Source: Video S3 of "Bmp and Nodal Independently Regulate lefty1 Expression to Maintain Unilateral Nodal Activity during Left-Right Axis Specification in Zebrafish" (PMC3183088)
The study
The authors ran a forward genetic screen in zebrafish for mutants with abnormal heart laterality, recovered a mutant called linkspoot (lin), and use it to study how left-right patterning is controlled. In zebrafish, Kupffer's vesicle (KV) is the ciliated organ at the posterior end of the embryo; its rotating cilia normally create a directional fluid flow needed for left-right patterning.

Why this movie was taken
It is one of three high-speed recordings of the KV at 8 somites (wild type, zygotic lin mutant, maternal-zygotic lin mutant). This one is the maternal-zygotic lin-/- embryo, which comes from a homozygous mutant mother and is itself homozygous mutant. The image is greyscale, in a single panel, with no fluorescent marker mentioned; contrast comes from transmitted light. The file has 250 frames of 640 by 480 pixels. Frame rate, scale and embryo orientation are not given, and no clock or scale bar is visible in the frames supplied.

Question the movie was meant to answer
What is the state of cilia rotation in the KV of a maternal-zygotic lin mutant, compared with wild type?

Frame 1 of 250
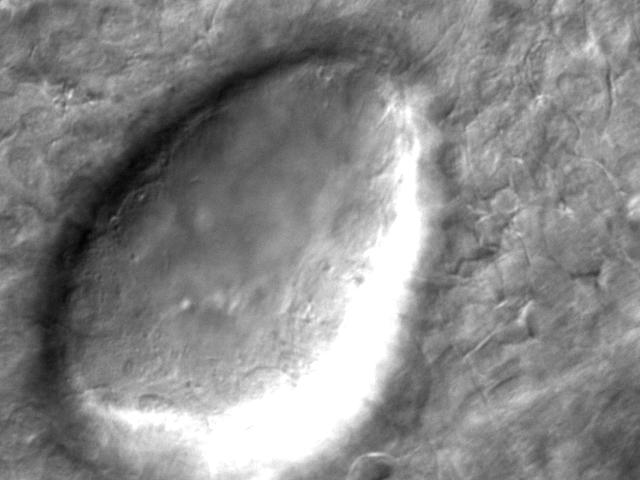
Kupffer's vesicle has opened into a large, smooth-walled, fluid-filled lumen, so this maternal-zygotic mutant has built the chamber in which left-right flow would normally arise. The broad dark and bright flanks are optical relief from the curved wall, and tightly packed tail-region cells surround it. From other work, the vesicle descends from dorsal forerunner cells, which form an epithelium around the lumen. Each lining cell projects one cilium, and about 80% of the cilia are motile by 10-12 somites (PMC5383854). Dynein motors slide the microtubule doublets to make the cilia rotate, in wild type about 34 times per second (PMC5383854). Their tilt and uneven distribution turn that rotation into a net circular flow, which biases Nodal signalling to the left lateral plate mesoderm and so guides heart looping.

The experiment asks whether the cilia still rotate once both the maternally supplied and embryonic sources of normal lin function are gone; in a zygotic mutant, maternal product could mask an early requirement. Two thin, faint shafts lie over the upper and middle lumen, one nearly flat and one steep and gently bowed, and are probably cilia; the round granules along the edge are not. One frame cannot separate beating from still cilia; that needs the coming frames.

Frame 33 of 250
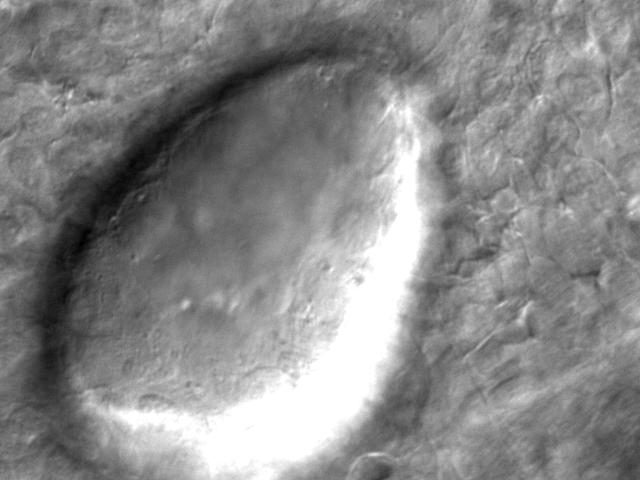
Cilia on the vesicle's lining are rotating, so dynein-driven motility survives the loss of both maternal and embryonic lin function. The shaft over the upper lumen lies flat at frame 1, vanishes at frame 2, stands up as a curve at frame 3 and is flat again at frames 4, 8 and 11. A neighbour in the middle of the lumen alternates between a steep bowed shaft (frames 1, 9 and 12) and a short oblique streak (frames 2, 5, 7 and 10). Each comes back to its own spot every three frames or so, as a tethered, cycling shaft should and a drifting particle or a stiff cilium should not.

At least eight sites over the lumen cycle in this way, five clear and three fainter, each completing roughly nine to thirteen turns if the camera takes at least two frames per turn. Similar patches of tail tissue show no such local cycle. The lining's granules and the cell borders stay put, as expected, because lumen growth and cell rearrangement take minutes to hours.

With only two or three frames per turn and no stated frame rate, neither the true beat rate nor the direction of rotation can be fixed.

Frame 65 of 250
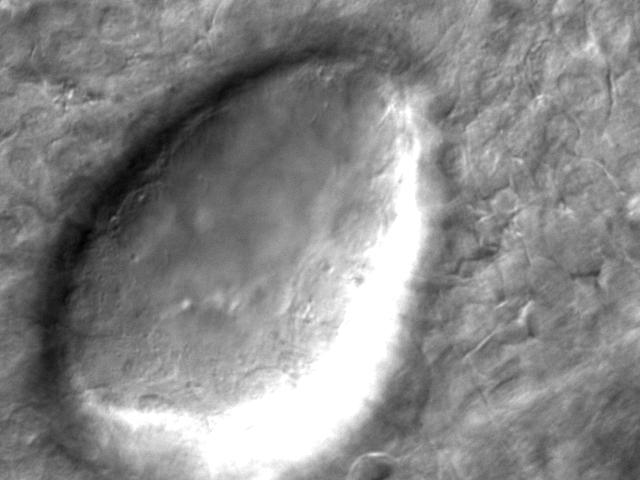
The same cilia keep rotating without a pause, and the areas they sweep show how they are mounted. Over the upper lumen the shaft traces a ring, which suggests that we look nearly along its axis. Near the narrow end a shaft traces a fan that narrows to one point, as a cilium seen from the side would, with that point probably its base. A curved epithelium whose cells each point a cilium into the lumen should give this mixture of views.

Rings and fans are what a shaft fixed at its base and driven round a cone leaves behind; still cilia would leave nothing. All eight sites stay active, so rotation is neither a brief twitch nor the work of a single cell. The lining and the surrounding tail cells hold their places, so the sweeping is not the whole vesicle shaking.

In other work, the tilt of such cones relative to the cell surface is what turns rotation into directional flow. Tilt cannot be measured from this one flat view, so rotation here does not by itself show that the flow is normal.

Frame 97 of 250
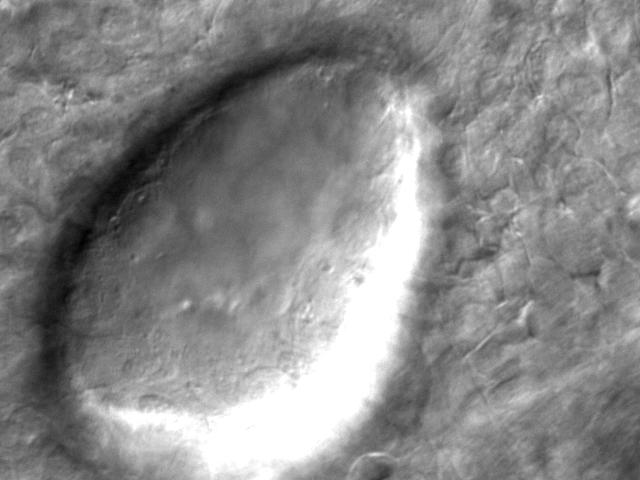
Each cilium on the vesicle's lining keeps its own pace, as expected of a motor built into each cilium rather than one shared rhythm. The two cilia toward the narrow end repeat fastest, about every 2.4 frames, while the cilia over the middle and broad end take about 2.8 to 3.5 frames. These are apparent rates, and would be true ones only if the camera takes at least two frames per turn.

The neighbours therefore slip in and out of phase, and I see no travelling wave from cell to cell. That fits an epithelium where each cell carries a single, well-separated cilium; in multiciliated airways, by contrast, densely packed cilia coordinate into waves. From other work, cilia in this organ normally vary in beat frequency, length and number, so a spread of paces is not by itself a defect.

The granules and cell borders still do not move, and nothing drifts through the lumen. In zebrafish mutants whose cilia are all immotile, such as twister, heart looping is randomised (PMC6008050); this vesicle does not share that cause.

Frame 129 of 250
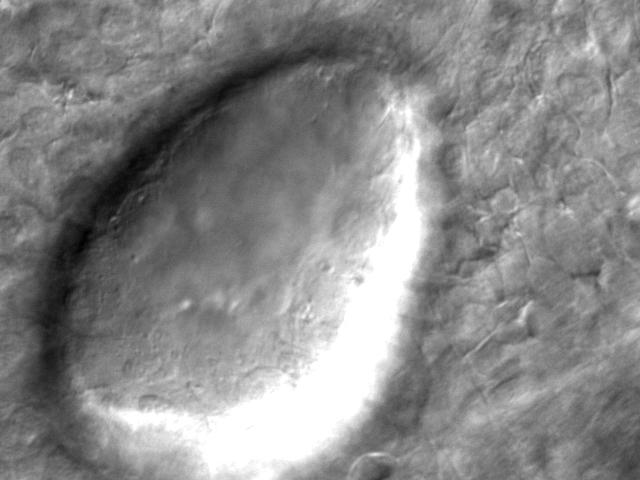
The rotating cilia are flexible and bow as they sweep. In the middle of the lumen the shaft is a curved arc during part of its turn and a short, bright streak during another, while the granules beside it stay fixed. Foreshortening as the shaft swings toward or away from the viewer probably explains the short phase, but a rigid straight rod would not show the arc. In other work, drag from the fluid bends these cilia, and longer ones shift from a near-straight cone to a helical sweep (PMC5383854). The shape here therefore looks like active rotation against viscous fluid.

All eight sites are still cycling. Since the motor clearly works in these cilia, the heart laterality defect could arise elsewhere: in the number, length or tilt of cilia, in flow sensing, in the midline barrier or in Nodal control in the lateral plate mesoderm. Visible rotation alone does not prove normal directional flow.

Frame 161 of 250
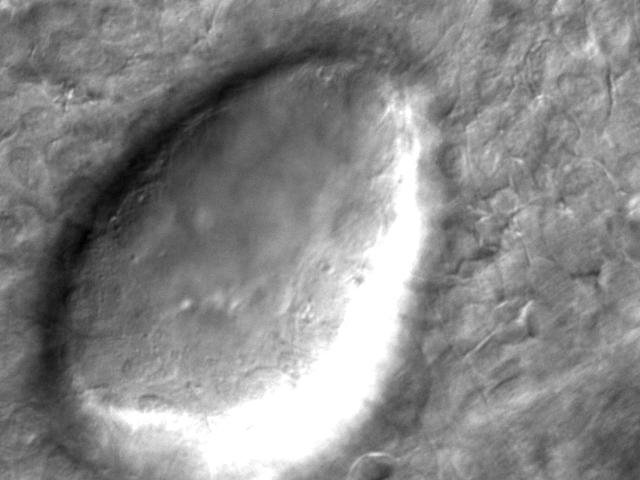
Rotation continues at all eight sites, and its style resembles that in the wild-type vesicle filmed for the same study. There too, thin shafts trace rings and fans over a fixed lining and repeat about every 2.4 to 3.5 frames, the same range as here. If the two films share a frame rate, which is not stated, the mutant's cilia beat at a normal pace.

Fewer cilia can be picked out in this mutant: eight to ten cycling sites, against twenty or more in wild type and a similar number in the zygotic mutant. That could mean fewer motile cilia, but one embryo of each kind, a different focal plane and a wall whose bright flank hides everything in front of it could produce the same difference. I would not call it a defect without counts.

Number can matter. In zebrafish, shifting the balance from motile to immotile cilia disturbs flow and laterality (PMC5608511), so a sparse but beating set could still pump weakly. The granules, ring-like outlines and cell borders keep their places.

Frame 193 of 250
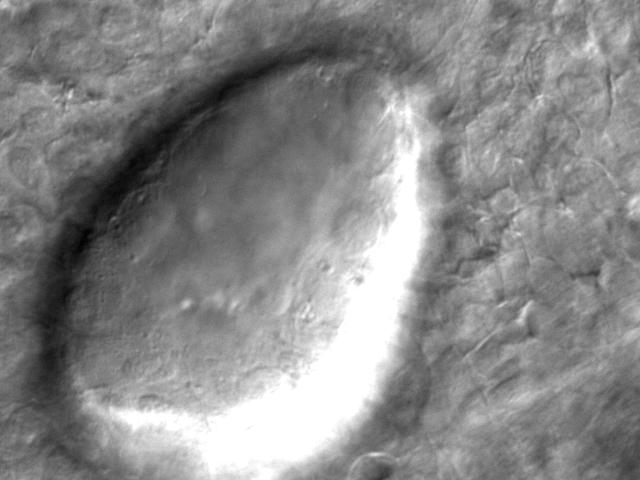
Cilia go on turning above an anchored lining, but the fluid they should be moving cannot be read. The faint streaks over the lumen are shafts caught at different points of their cycle, and the tiny speck near the narrow end is probably another, bright when its shaft is foreshortened and dim when it swings out. The cells beneath stay where they were.

No free particle is carried through the lumen. In the wild-type film one small particle travels steadily along a curved path across the vesicle, which makes the circular flow visible. Its absence here means that no tracer happens to be in view, and it cannot show that flow is missing.

Rotation and flow must be judged separately. From other work, flow depends on beat frequency and on the cilia's length, tilt, number and placement, and some positions in the zebrafish vesicle, such as the ventral pole, work against the useful direction (PMC5383854). Motile cilia could therefore still drive weak or misdirected flow.

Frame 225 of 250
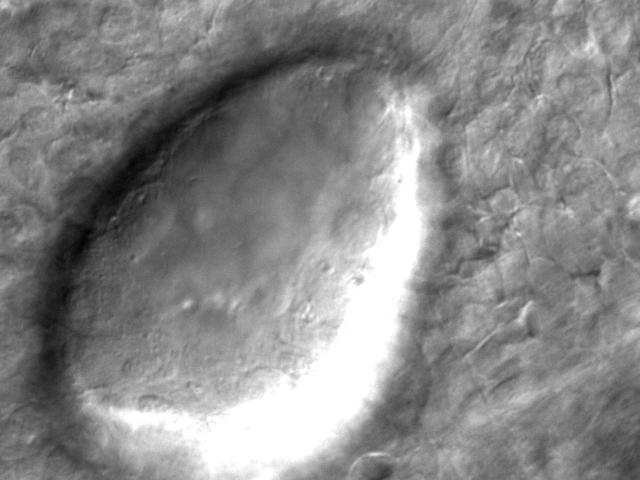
The cilia on the vesicle's lining are still rotating, and the shaft over the upper lumen shows it well: steep and curved at frame 193, nearly flat at frame 204, hooked at frame 220 and flat again at frame 225, always around one spot. In the frames between, it runs through the same cycle about every three and a half frames. The granules and blurred bright spots beside it keep almost exactly their places. A shaft tethered at its base and swept round by dynein looks like this, whereas a stiff, immotile one would keep a single angle.

It is one of at least eight such cilia, each holding its own steady pace. The regularity argues against the stuttering or irregular strokes that appear in some zebrafish mutants with faulty dynein assembly (PMC6008050), at least in the cilia that can be seen.

Since rotation is retained without maternal or zygotic lin function, the laterality defect probably arises outside the basic ciliary motor, perhaps in flow sensing, Nodal control or the midline barrier. A change in cilia number, length or tilt is not excluded.

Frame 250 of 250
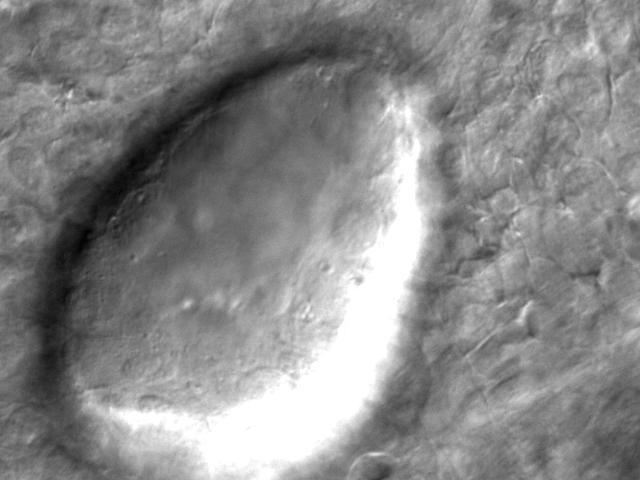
Cilia rotate to the end of the recording in this maternal-zygotic mutant, at eight or more sites on the vesicle's lining. The shaft over the upper lumen, flat at frame 225, stands up as a curve at frame 237, is flat again at frame 242 and is nearly lost by frame 250. These are phases of one repeating turn; the cilium does not stop and restart. A neighbour in the middle of the lumen changes angle over the same frames. All the sites still cycle at close to the pace they kept from the start, so the motors do not tire or stall within about 70 to 105 turns, if the camera takes at least two frames per turn.

Complete paralysis is excluded for these cilia. Wild type shows the same kind of rings and fans, so lin is not needed for a cilium to rotate. It probably acts elsewhere, perhaps in keeping Nodal signalling one-sided, which this movie cannot test. Net flow, direction of rotation and the share of cilia that are immotile also remain unread.

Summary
Kupffer's vesicle is an epithelial chamber. From other work, dynein-driven rotation of its tilted, unevenly distributed cilia produces a directional flow that biases Nodal signalling to the left. This maternal-zygotic mutant had already built a large, inflated lumen at frame 1, and its cilia rotate throughout the recording. At least eight shafts cycle about fixed points on the lining, five clear and three fainter, from the first frames to frame 250. Each repeats about every 2.4 to 3.5 frames at its own steady pace, the fastest near the narrow end. Their sweeps trace rings or fans, as tethered, flexible cilia seen along the axis or from the side should. The lining, its granules and the surrounding tail cells stay almost perfectly still, so the motion belongs to the cilia. No particle was carried through the lumen, so flow was never visible.

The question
The movie answers the main point: cilia still rotate without maternal or zygotic lin function. The wild-type film shows the same ring and fan sweeps in the same range of frames per turn, and the zygotic mutant also has rotating cilia. If wild-type cilia turn about 34 times per second (PMC5383854), the films would run near 100 frames per second and this one would last about 2.5 seconds, but that is a guess because the frame rate is not given. Direction of rotation, net flow and the fraction of immotile cilia cannot be read. Retained rotation makes loss of the ciliary motor an unlikely cause of the heart defect. In zebrafish mutants whose cilia are all immotile, heart looping is randomised (PMC6008050); lin must disturb laterality another way, for instance through flow sensing, Nodal control or the midline barrier, or through cilia number, length or tilt.

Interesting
1. The lumen is inflated and tapers towards one end. Lumen formation and fluid secretion probably do not require lin (fairly confident), though subtle size or shape defects remain possible. Measure lumen volume and cell shape in stage-matched wild types, with labelled membranes and tight junctions.

2. Only eight to ten rotating cilia could be picked out here, against twenty or more in the wild-type and zygotic films. Motile cilia might be sparse, which would weaken flow even with working motors, but a different focal plane, the bright flank and one embryo per genotype could explain it (low confidence). Count and measure cilia with acetylated tubulin and Arl13b labelling, image motility at several depths, and track injected beads. A drifting particle traces an arc in the wild-type film, so flow should be easy to compare.

3. Granules and ring-like outlines stay in place on the lining, even near beating cilia; only one bright granule creeps slightly late in the recording. They could be apical vesicles, protrusions or cell borders; their anchoring is clear, but their identity is a guess. Any flow seems not to dislodge them. Label apical membrane, actin and endosomes, and compare the genotypes to see whether they relate to lin at all.

